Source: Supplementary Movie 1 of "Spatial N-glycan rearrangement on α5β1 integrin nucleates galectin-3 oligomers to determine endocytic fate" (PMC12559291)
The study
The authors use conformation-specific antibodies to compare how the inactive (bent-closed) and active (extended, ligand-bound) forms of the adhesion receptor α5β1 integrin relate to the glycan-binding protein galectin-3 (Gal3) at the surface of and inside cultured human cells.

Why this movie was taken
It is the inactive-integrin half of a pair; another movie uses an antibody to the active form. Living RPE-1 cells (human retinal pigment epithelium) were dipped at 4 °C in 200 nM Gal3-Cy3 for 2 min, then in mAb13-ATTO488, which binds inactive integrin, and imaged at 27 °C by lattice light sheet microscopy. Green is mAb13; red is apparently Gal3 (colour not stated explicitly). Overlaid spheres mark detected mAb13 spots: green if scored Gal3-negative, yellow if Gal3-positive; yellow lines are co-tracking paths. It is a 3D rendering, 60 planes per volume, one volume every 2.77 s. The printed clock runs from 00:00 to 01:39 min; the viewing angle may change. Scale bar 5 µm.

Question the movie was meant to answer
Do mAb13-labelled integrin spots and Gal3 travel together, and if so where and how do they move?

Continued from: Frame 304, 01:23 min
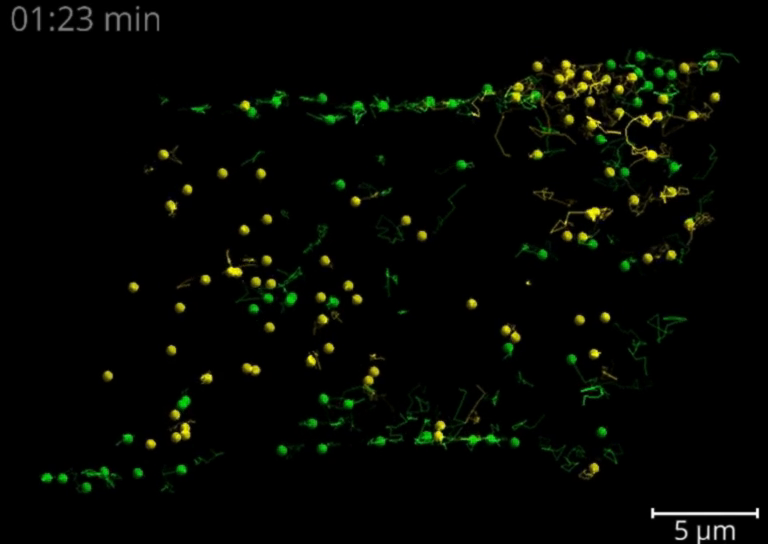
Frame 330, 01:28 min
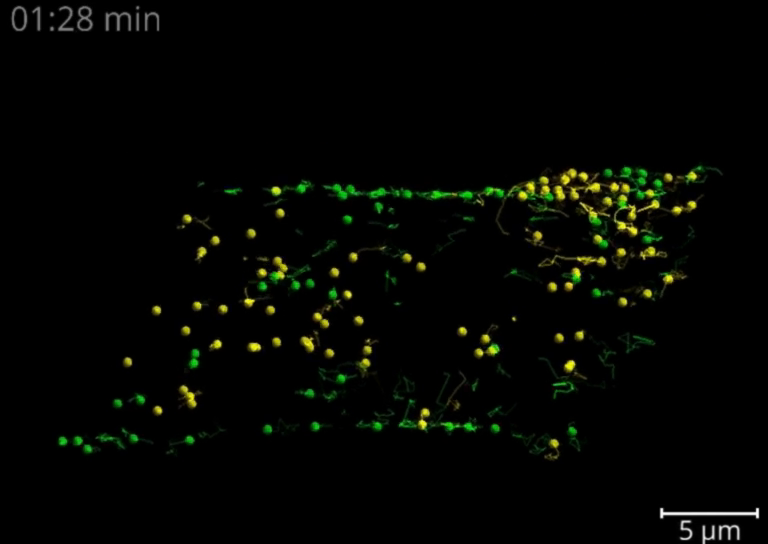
Inactive integrin and Gal3 continue to meet and separate as mobile carriers over these two volumes. In the Gal3-rich half, two double-positive spots nearly overlapping at 01:23 are about 0.8 µm apart at 01:25 and 1.4 µm at 01:28. They lie where an earlier double-positive carrier arrived, so that meeting was probably transient rather than complete fusion, although endosome fission could also produce the split.

The Gal3-negative and double-positive spots that had swapped sides move farther apart, to about 1.1 µm, then return to within about 0.4 µm. This makes one-way passing less likely and suits confined wandering or intermittent tethering. It says nothing about Gal3 transfer, because each mark keeps the score of its track.

Two Gal3-negative spots deeper in the cell are no longer marked at 01:28, perhaps lost to detection rather than degraded. Isolated double-positive spots mostly stay put. The cell's apparent flattening is the tilting view, which may also hide some motion.

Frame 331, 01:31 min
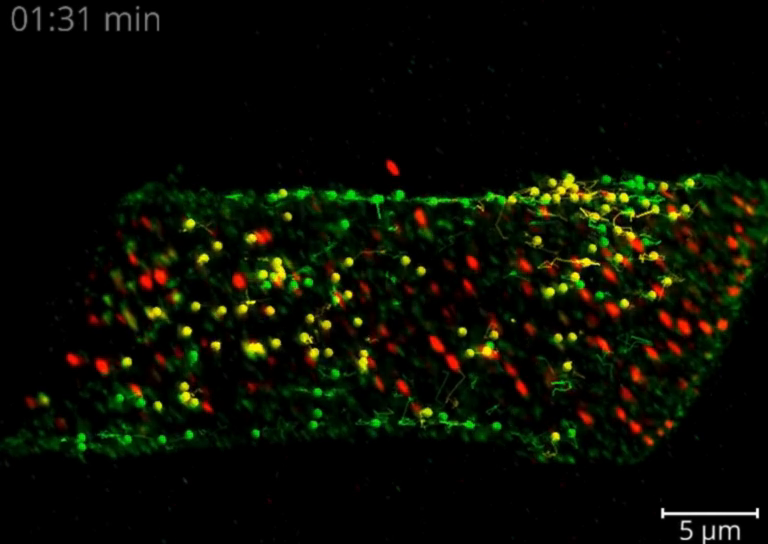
The cell still holds separate pools of inactive integrin and Gal3 after a minute and a half at 27 °C. With fluorescence shown again, mAb13 still outlines the plasma membrane and Gal3 still fills bright puncta, so there has been no obvious wholesale clearance from the surface or merging of the two pools. Most of the brightest Gal3 puncta have no integrin mark. Many Gal3-positive marks show no comparable Gal3 signal extending beyond them, so shared carriers probably hold relatively little Gal3, although the marks hide their centres. The Gal3-filled far end also lacks marks, perhaps because it was not scored.

Motion in this single volume is again local. One double-positive spot runs back about 0.8 µm along its long path toward the cut end, fitting opposing motors or diffusion. The Gal3-negative and double-positive spots that had swapped sides separate from roughly 0.4 to 0.7 µm, so their contact was probably not stable fusion.

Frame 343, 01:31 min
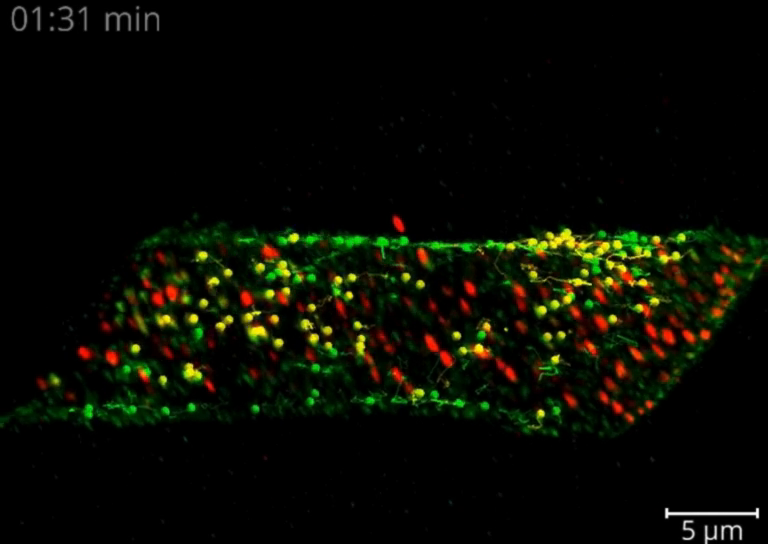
The cell shows no new behaviour here. The clock stays at 01:31, so this is one recorded moment seen while tilting, and the flattening of the cell and the closing gaps between its long edges are foreshortening. Neither inactive integrin nor Gal3 has moved, and no path has lengthened.

The tilt does give a modest check on where the pools lie. The dense double-positive group stays against one long edge, level with the Gal3-negative spots along it, so these structures are probably truly peripheral: surface clusters or endosomes just beneath the membrane, which the marks cannot distinguish. Most bright Gal3 puncta in the Gal3-rich half still have no integrin mark beside them, so their separateness is not an accident of one angle. In the small mid-cell cluster, a Gal3-negative spot shows more clearly between its double-positive neighbours, which suggests that closeness in projection partly reflected overlap in depth rather than a shared carrier.

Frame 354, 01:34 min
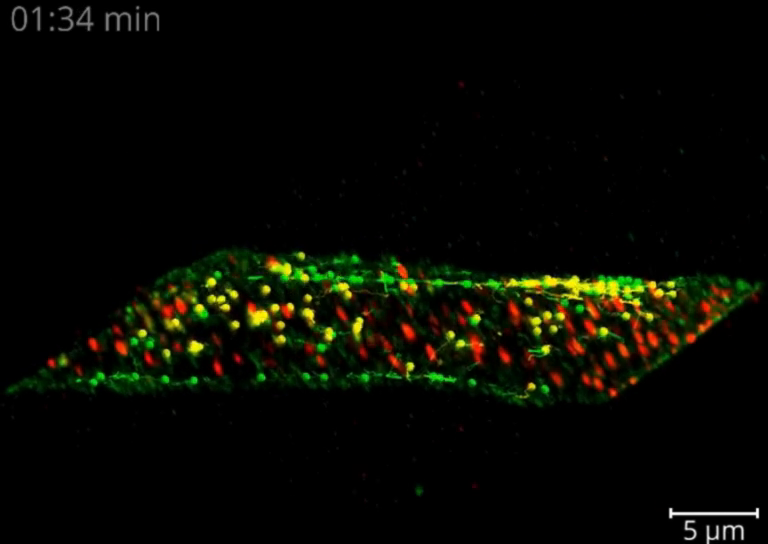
The cell still moves inactive integrin mostly in short local steps; this is one new volume, followed by further tilting at the same recorded moment. In the mid-cell cluster, a Gal3-negative spot and a double-positive one close from roughly 0.6 µm to near overlap, another contact that could be confined wandering, shared tethering or a meeting of carriers. Just beside them, one of two double-positive spots about 0.8 µm apart is no longer marked, and a Gal3 punctum is visible where it stood. Integrin may have left that Gal3, or the two carriers may have merged, but missed detection is equally possible.

The dense double-positive group narrows into a thin band, more than the whole cell does. It may therefore lie in a sheet seen nearly edge-on, as integrin in or just beneath the side membrane would. The stray Gal3 punctum now overlaps the cell's edge only by projection.

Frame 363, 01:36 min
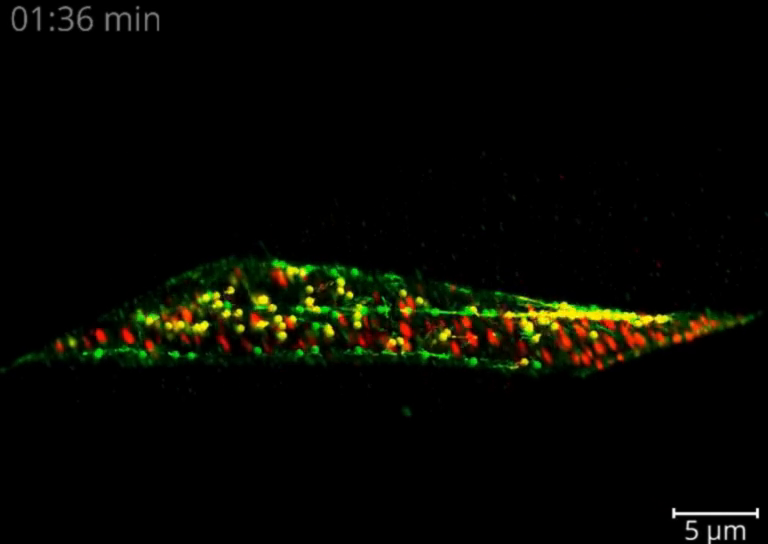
The cell again moves shared cargo in a short step. Near mid-cell in the Gal3-rich half, a double-positive spot shifts roughly 0.7 µm in this one new volume to sit beneath a double-positive neighbour, its path lengthening behind it. A brief motor-driven step or diffusion would fit. The Gal3-negative and double-positive spots that had just come together nearby remain in near overlap, so their contact lasts at least two volumes, as shared tethering or docking would allow. Farther toward the cut end, a second double-positive mark appears beside an existing one, perhaps an arrival or simply a faint spot crossing threshold. Most others stay local.

The rest is tilting, which helps place the pools. Paths in the dense double-positive group pass through a thin band and then fan out on its other side, supporting a sheet-like arrangement near the side membrane. mAb13-labelled membrane now rises beyond one row of Gal3-negative spots, so what I called a long edge there is not the cell's outer limit from every angle; those spots probably follow a lower or lateral margin beneath a domed cell body.

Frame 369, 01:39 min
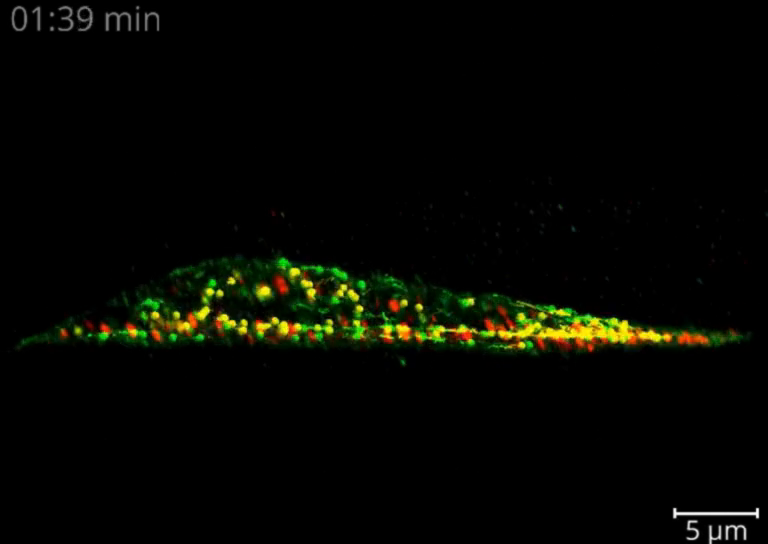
The cell shows little clear reorganisation in this last volume. In the Gal3-rich half, a Gal3-negative and a double-positive spot near the base close from roughly 0.7 to 0.5 µm, another small local step.

The nearly edge-on view shows a low dome, about 4–5 µm high, over a flat base, probably the coverslip side. Both rows of Gal3-negative spots collapse onto that base, so they are better described as following the basal margins than the cell's outer edges. Other Gal3-negative spots ride along the top of the dome, in or just under the upper membrane. Double-positive spots lie low and also arch through the dome, around a sparsely marked region several micrometres wide, possibly the nucleus; perinuclear endosomes would fit. The dense double-positive group opens into a wedge between base and sloping upper membrane, with most of its spots near the base, so surface and shallow endosomal sites both remain possible.

Overall, inactive integrin and Gal3 share some structures and occasionally move together over several volumes, but substantial pools remain separate and integrin also travels without detectable Gal3. Shared movement does not show that Gal3 drives transport.

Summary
Α5β1 integrin binds fibronectin and cycles between the surface and endosomes; Gal3 binds its glycans and, in other work, helps build clathrin-independent carriers. At 00:00, inactive integrin (mAb13) already outlines the plasma membrane, while Gal3 sits in discrete puncta, some also mAb13-positive. Uptake probably began before recording. At 00:24, most puncta in one half of the cell carry Gal3 alone, while about half of those in the other are double-positive.

Spot scoring, from 00:27, separates Gal3-negative integrin, along the basal margins and on the upper membrane, from Gal3-positive integrin, mostly deeper plus a dense group near one side. Most spots wander locally. Exceptions include a Gal3 carrier without detectable integrin that covers about 4 µm, probably 6, toward the cut end (00:33–00:41), a double-positive spot moving inward about 1.2 µm (00:44–00:55) and carriers that meet and part (01:03–01:31). Gal3-negative integrin also travels, one path reaching nearly 3 µm by 01:06. From 00:44 to 01:23 the marked Gal3-negative spots fall by roughly a third, from uptake, fading or ended tracks. At 01:31 surface integrin and Gal3-only puncta persist.

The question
The movie answers partly. Some inactive integrin and Gal3 do move together: double-positive spots step roughly 0.8 µm by 00:41, one moves steadily inward at about 0.1 µm/s (00:44–00:55), and another covers about 1.5 µm in 8 s (01:03–01:12). They lie mainly inside the outline and in the dense group near one side, moving in short, often reversing steps. Most barely move.

Association is incomplete, as Gal3-only puncta and mobile Gal3-negative integrin show. Gal3 fluorescence is hidden from 00:44 until 01:31, so co-movement then rests on the scoring, which stays fixed along each track and cannot report gain or loss of Gal3. Endosomes are likely but unmarked, and neither a role for Gal3 in transport nor a contrast with active integrin can be judged here.

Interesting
First, Gal3-only puncta favour one half of the cell (00:24), perhaps reflecting regional uptake or distinct endosome populations. I am fairly sure of the bias in this cell, not its cause. Mapping Rab5, Rab11, LAMP1 and the centrosome in many whole cells would test it.

Second, double-positive integrin crowds near one side (00:27–01:39), opening into a wedge between base and upper membrane. This could be a site of uptake or recycling. The cluster is clear, though Gal3 crowding may inflate its scores. Quenching surface fluorophores, or stripping surface Gal3 with lactose, would separate surface from internal signal; randomised positions would measure chance overlap.

Third, mobility differs between the pools. Away from the margins (00:44–01:20), double-positive spots typically shift 0.10 µm per volume and Gal3-negative ones 0.22 µm, while two Gal3-only carriers reached about 0.7 µm/s (00:33–00:38). Shared cargo may sit in tethered endosomes while Gal3-negative integrin diffuses in membrane and some Gal3 rides motors with other cargo. I am confident of the difference in this cell, not of the cause, since dim spots are located less precisely. Nocodazole, surface quenching and faster imaging with both signals visible would test it.

